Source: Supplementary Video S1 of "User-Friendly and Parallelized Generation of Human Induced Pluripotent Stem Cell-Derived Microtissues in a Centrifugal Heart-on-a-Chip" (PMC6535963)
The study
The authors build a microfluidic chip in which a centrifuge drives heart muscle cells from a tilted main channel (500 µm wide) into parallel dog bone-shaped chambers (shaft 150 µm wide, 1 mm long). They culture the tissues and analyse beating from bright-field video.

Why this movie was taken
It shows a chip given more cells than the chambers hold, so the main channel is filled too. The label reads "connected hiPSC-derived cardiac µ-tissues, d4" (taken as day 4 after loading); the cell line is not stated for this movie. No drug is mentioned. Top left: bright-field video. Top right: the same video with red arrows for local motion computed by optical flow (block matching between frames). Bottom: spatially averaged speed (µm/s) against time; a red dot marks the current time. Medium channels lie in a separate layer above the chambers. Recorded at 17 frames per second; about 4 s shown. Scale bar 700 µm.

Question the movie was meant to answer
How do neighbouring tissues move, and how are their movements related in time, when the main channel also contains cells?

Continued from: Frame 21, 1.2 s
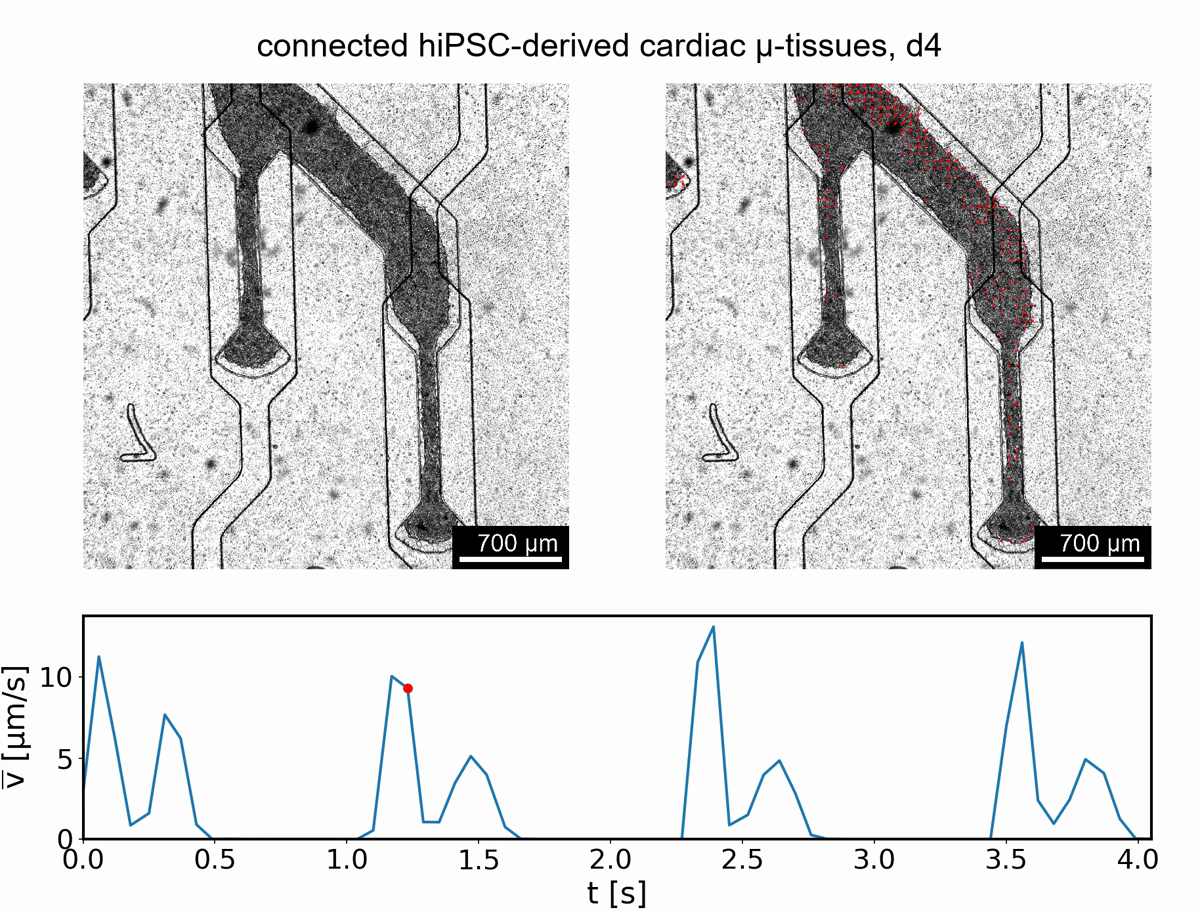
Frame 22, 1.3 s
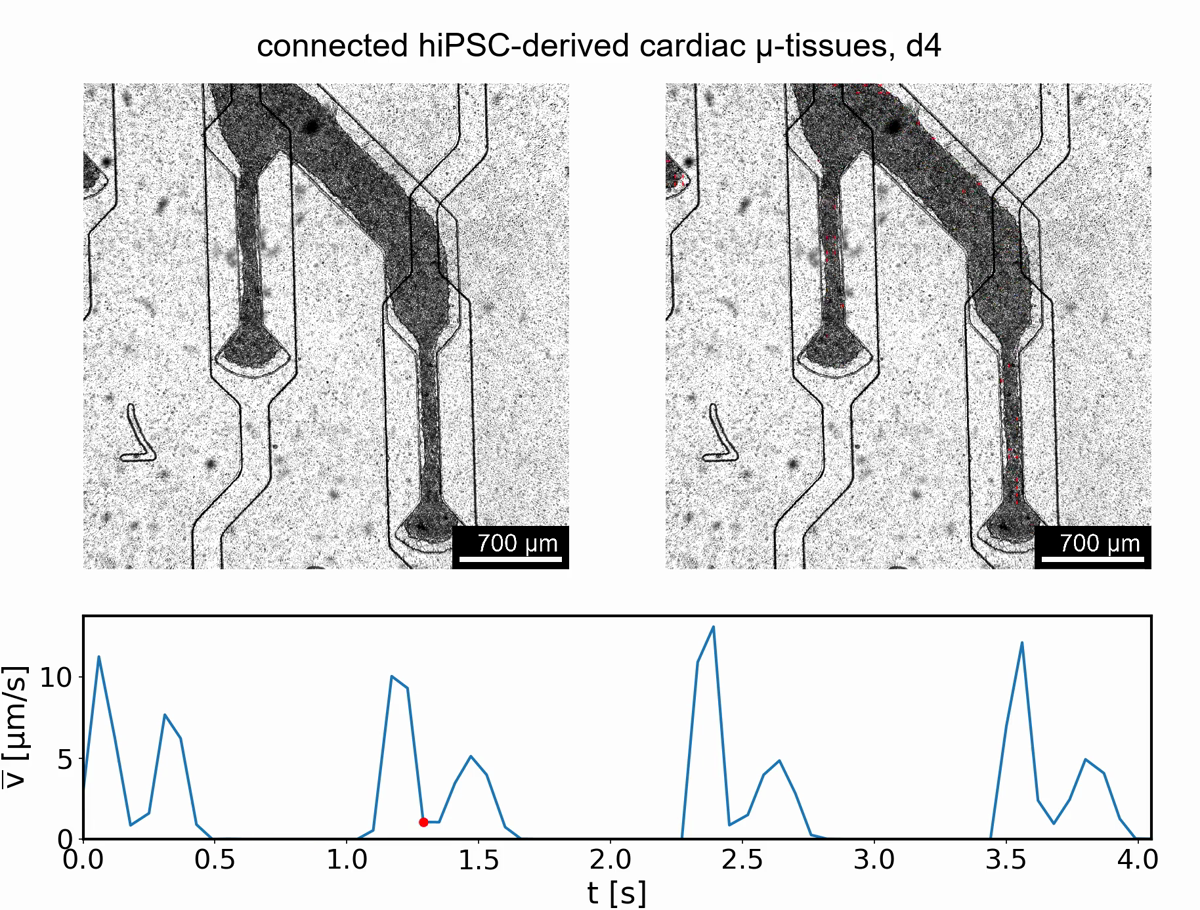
The tissue has probably reached its second turning point, with shortening over and force still held. Mean speed has dropped from about 9 to 1 µm/s in one frame. The bridge and farther upper knob, which were moving most, have stopped together apart from a few vectors at the bridge's outer margin, which again stands about 2 µm inward of its resting place. Their contraction has probably come into balance with the strain it built up.

Small movements persist midway along the first fibre, low in the farther shaft and in the third tissue's knob, the same places as at the first turning point, so chance detection is less likely. They again have different meanings. The first midshaft had paused one frame ago and is now moving back toward the main channel, while the third tissue's knob is still moving inward. The first fibre thus turns ahead of the bridge and the third tissue behind it. A staggered excitation would produce that order, and so would segments of different stiffness pulling on one another.

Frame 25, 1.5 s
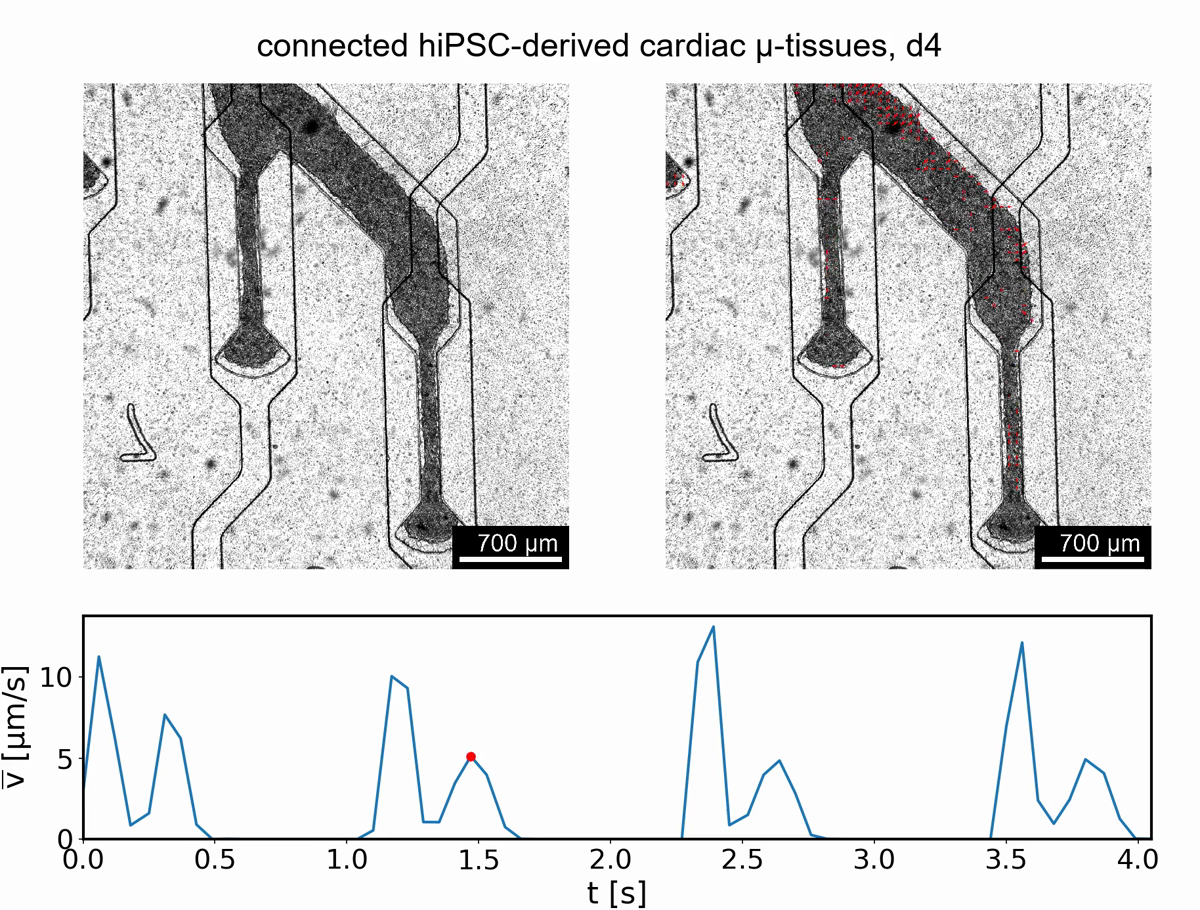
The connected tissue is relaxing from its second beat, now at its fastest. Mean speed stayed near 1 µm/s for one more frame, then climbed over two frames to about 5. The first shaft moved early, showing much of its motion during the climb and less now, while motion along the bridge's outer margin near the first chamber keeps building as that margin springs back outward. The first midshaft has not merely recoiled: it has passed its resting position by roughly 0.4 µm toward the main channel while the bridge is still largely contracted. Elastic recoil alone would stop at rest, so neighbouring tissue is probably pulling this segment. The third tissue's knob was still one frame ago and moves again now, again turning around about one frame later.

The first beat's relaxation peaked higher, near 7.7. In both beats, movement summed over relaxation is less than over shortening, although the tissue returns to rest. Slow recoil probably slips below pixel-limited detection, so a lower hump need not mean incomplete relaxation.

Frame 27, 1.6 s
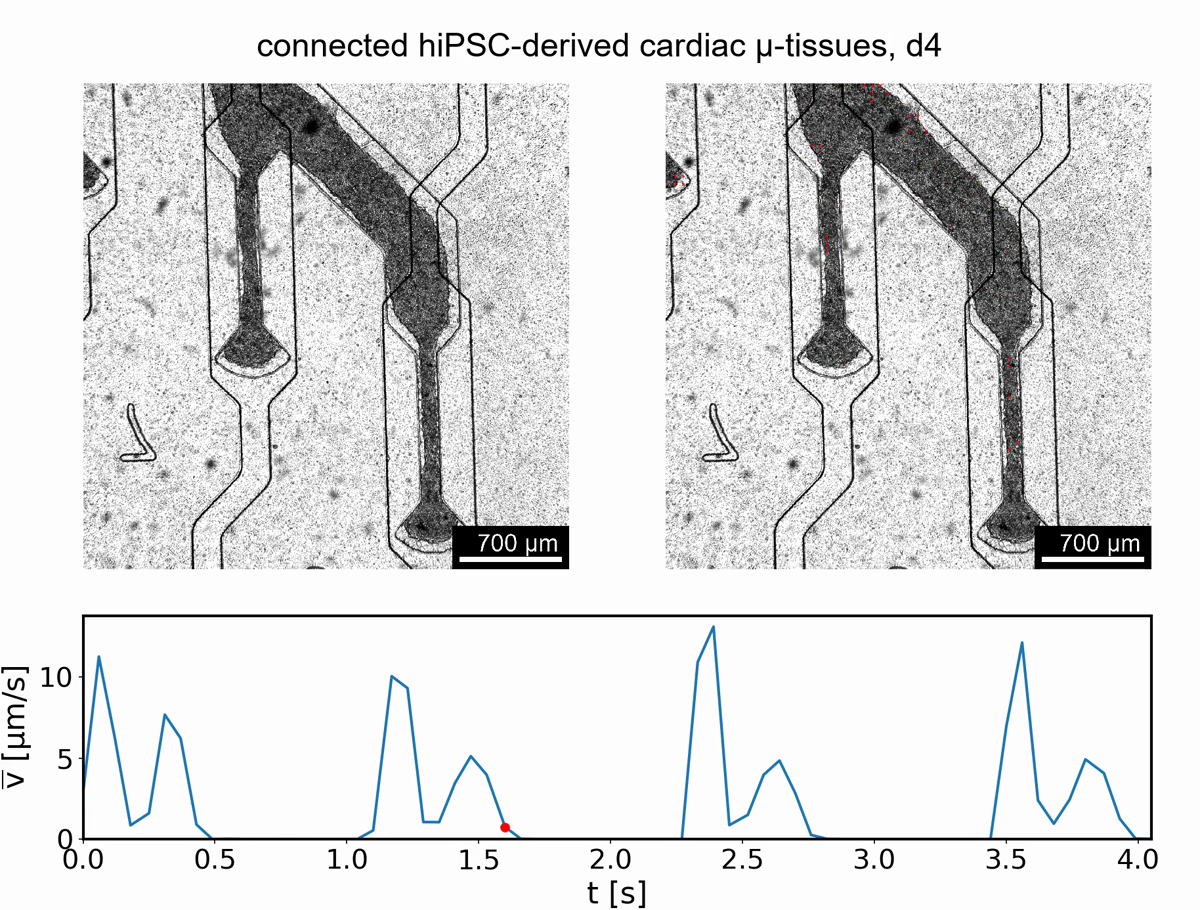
The tissue has nearly finished relaxing from its second beat: mean speed eased from about 5 to 4 µm/s, then fell below 1. Most cross-bridges have probably let go and the stored strain is almost spent. The recoil hump was lower than in the first beat but lasted about a frame longer, so the tissue relaxed more gradually. Calcium may have cleared less uniformly, although coarse sampling could contribute.

The bridge's outer margin near the first chamber was still recoiling one frame ago and has now largely stopped, with scattered movement left in both shafts. The first midshaft was moving again then, probably returning from its excursion past rest now that the bridge no longer pulls on it. Its two bouts of movement are therefore a swing out and back, not one long relaxation. The third tissue's knob again keeps moving as the rest quiets, as at the first beat's end. With its later turnaround, this suggests a small, repeatable lag, from later excitation, slower relaxation or a softer load.

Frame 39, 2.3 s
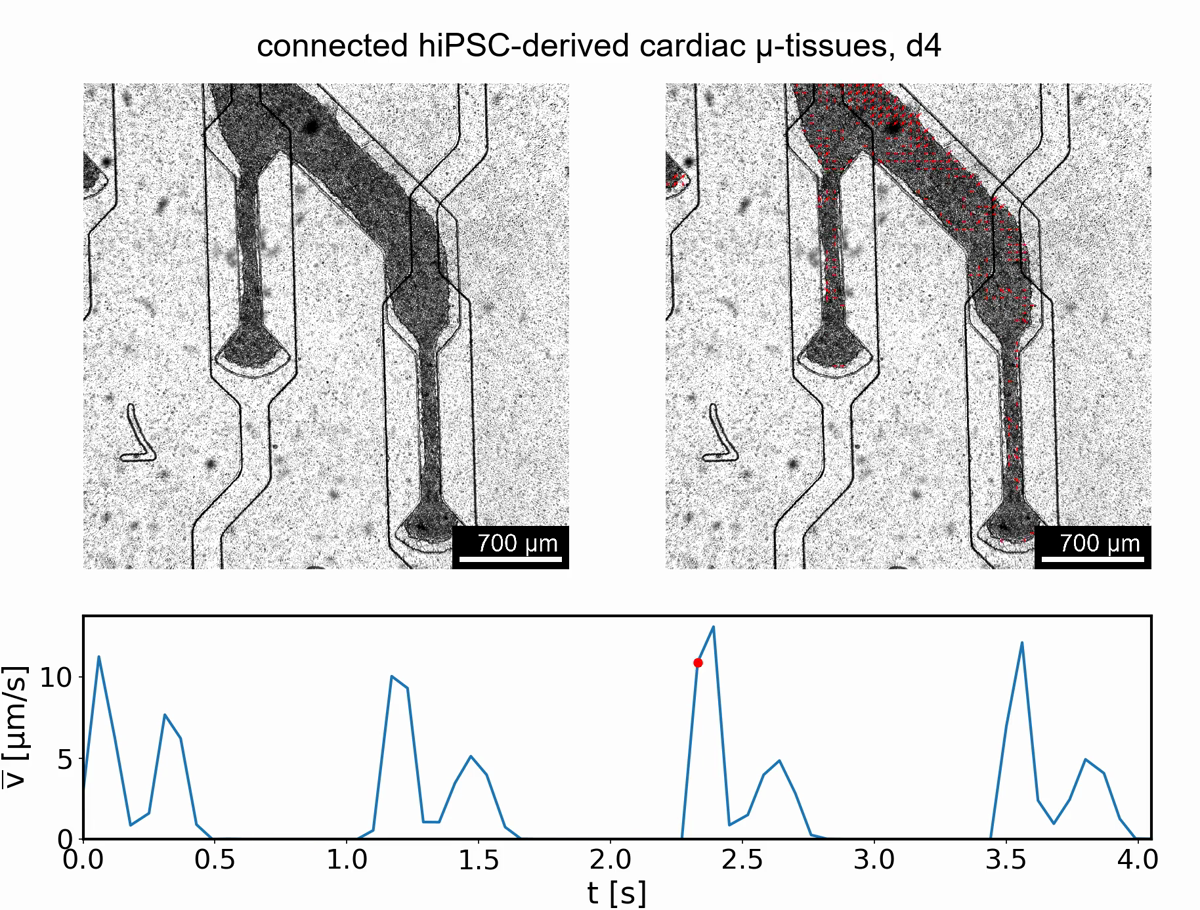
The connected tissue has rested fully and is now shortening in its third beat. The third tissue's knob, which had lingered, was also still by 1.7 s, so its lag is brief. Mean speed then stays at zero until about 2.27 s before leaping to 11 µm/s in one frame.

Both shafts, the bridge, the farther upper knob and the third tissue's knob have all joined within that frame, so any delay between regions is shorter than about 60 ms. Such a tight start after a silent pause fits excitation spreading rapidly through gap junctions. This onset fell between frames, so it can neither confirm nor exclude the small lead the first fibre showed in the second beat. The bridge's outer margin again moves mostly across its length, and a few vectors mark the end knobs' edges, probably tugged by their shafts.

Beats come roughly 1.1 to 1.2 s apart, a fairly steady rhythm that suggests one dominant pacemaker group. Its location stays unresolved.

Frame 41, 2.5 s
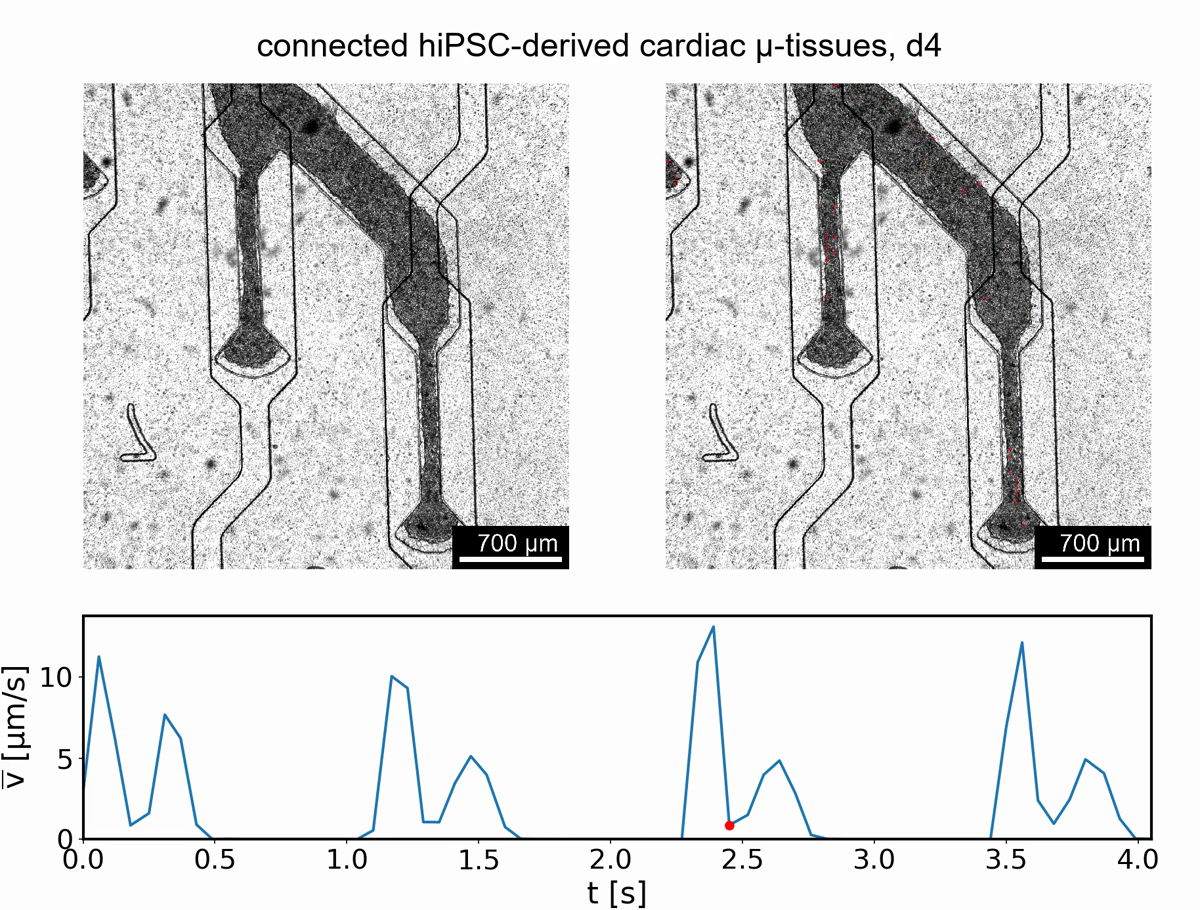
The tissue has probably reached its third turning point, held short with force still on. Mean speed rose to about 13 µm/s, the fastest yet, then fell within one frame to just under 1. At the peak the bridge and farther upper knob moved most densely, and both stopped together.

Movement detected during shortening adds up to about 1.5 µm on average, against roughly 1.2 in the earlier beats, yet the bridge's outer margin stands only about 2 µm inward, as before. The contraction is therefore probably no stronger; with 60 ms between frames, this beat's fast phase simply fell on two samples. The same timing may explain why the first chamber's entrance was still moving at this peak.

Residual movement again sits midway along the first fibre, low in the farther shaft and in the third tissue's knob, so this pattern is reproducible. The first midshaft is again near its own turn back toward the main channel, whereas the third knob is still completing its inward movement, so the parts do not all turn at once.

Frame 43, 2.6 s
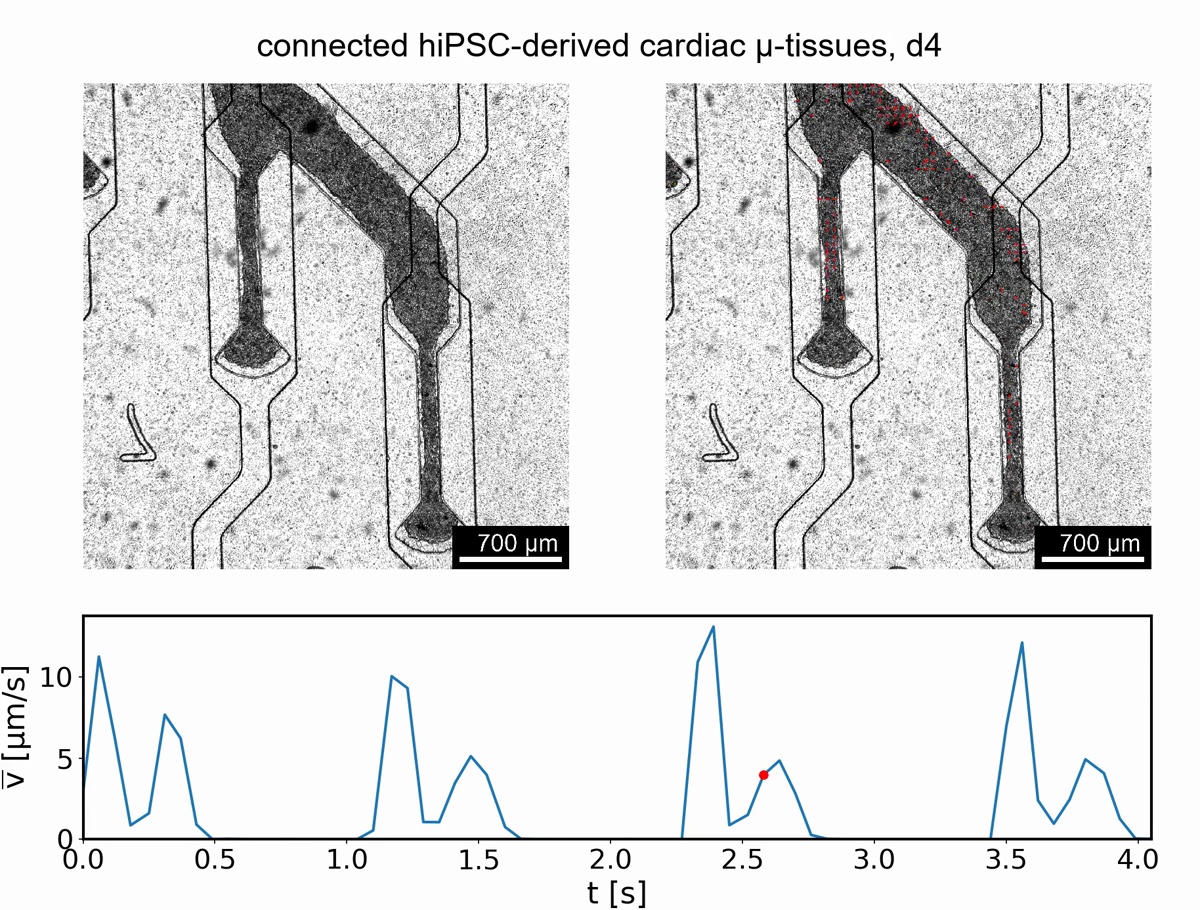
The connected tissue is now relaxing from its third beat, and the recoil is gaining speed: mean speed rose from just under 1 to 1.5, then to 4 µm/s. Parts of the shafts lead again. The first midshaft is moving strongly back toward the main channel and has already passed its resting position, while the bridge is still almost fully contracted and its outer margin is only now joining in. That segment is probably being pulled by its contracted neighbours as well as relaxing. In the farther shaft, motion has shifted from near the end knob toward midshaft, so its segments probably do not release in unison.

The third tissue's knob has fallen still while the rest speeds up, as it did in the first two beats, which strengthens the case for its later turnaround. The relaxing tissue is thus out of step by about a frame at each end, with the first midshaft ahead of the bridge and the third knob behind it. Later excitation would explain such an order, but so would slower relaxation or a different load.

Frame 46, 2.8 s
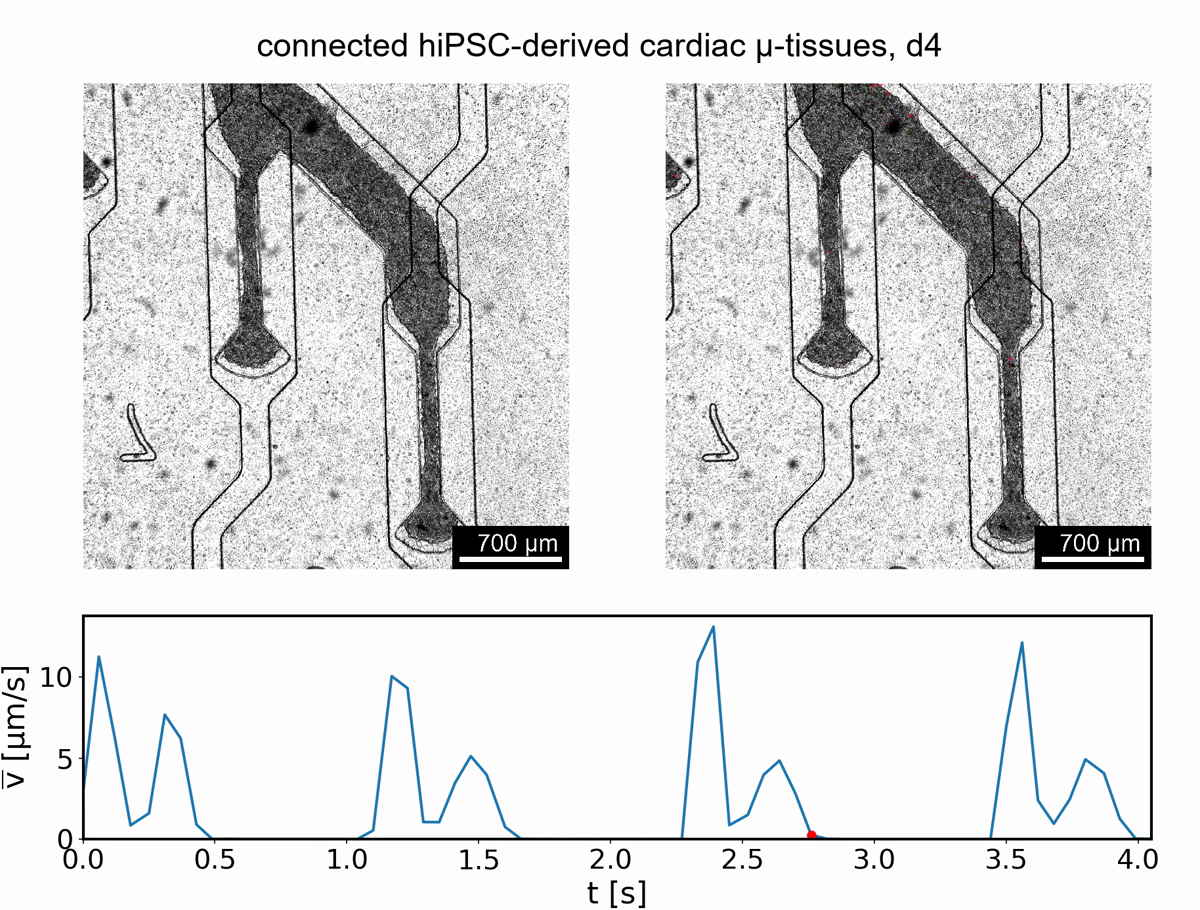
The connected tissue has nearly completed relaxation from its third beat. Mean speed peaked near 5 µm/s, fell to about 3, then to roughly 0.3, so most cross-bridges have probably detached and little stored strain remains to drive recoil.

Regions settled unevenly. The farther upper knob was largely quiet one frame ago, while the bridge near the first chamber and the first midshaft still moved; only a few vectors remain now, mainly on the bridge's outer margin. The midshaft's late movement is probably its return from beyond rest, released as the bridge lengthens.

The third tissue's knob resumed moving at the recoil peak, fitting its later turnaround, and one frame ago was still moving strongly as the average fell. It has now quieted almost with the rest, but this frame falls later in the recoil than those that closed the first two beats, so its lingering is not contradicted.

Detected recoil totals about 0.8 µm, much as in the second beat, so the two relaxations were probably similar, although slow recoil may be missed.

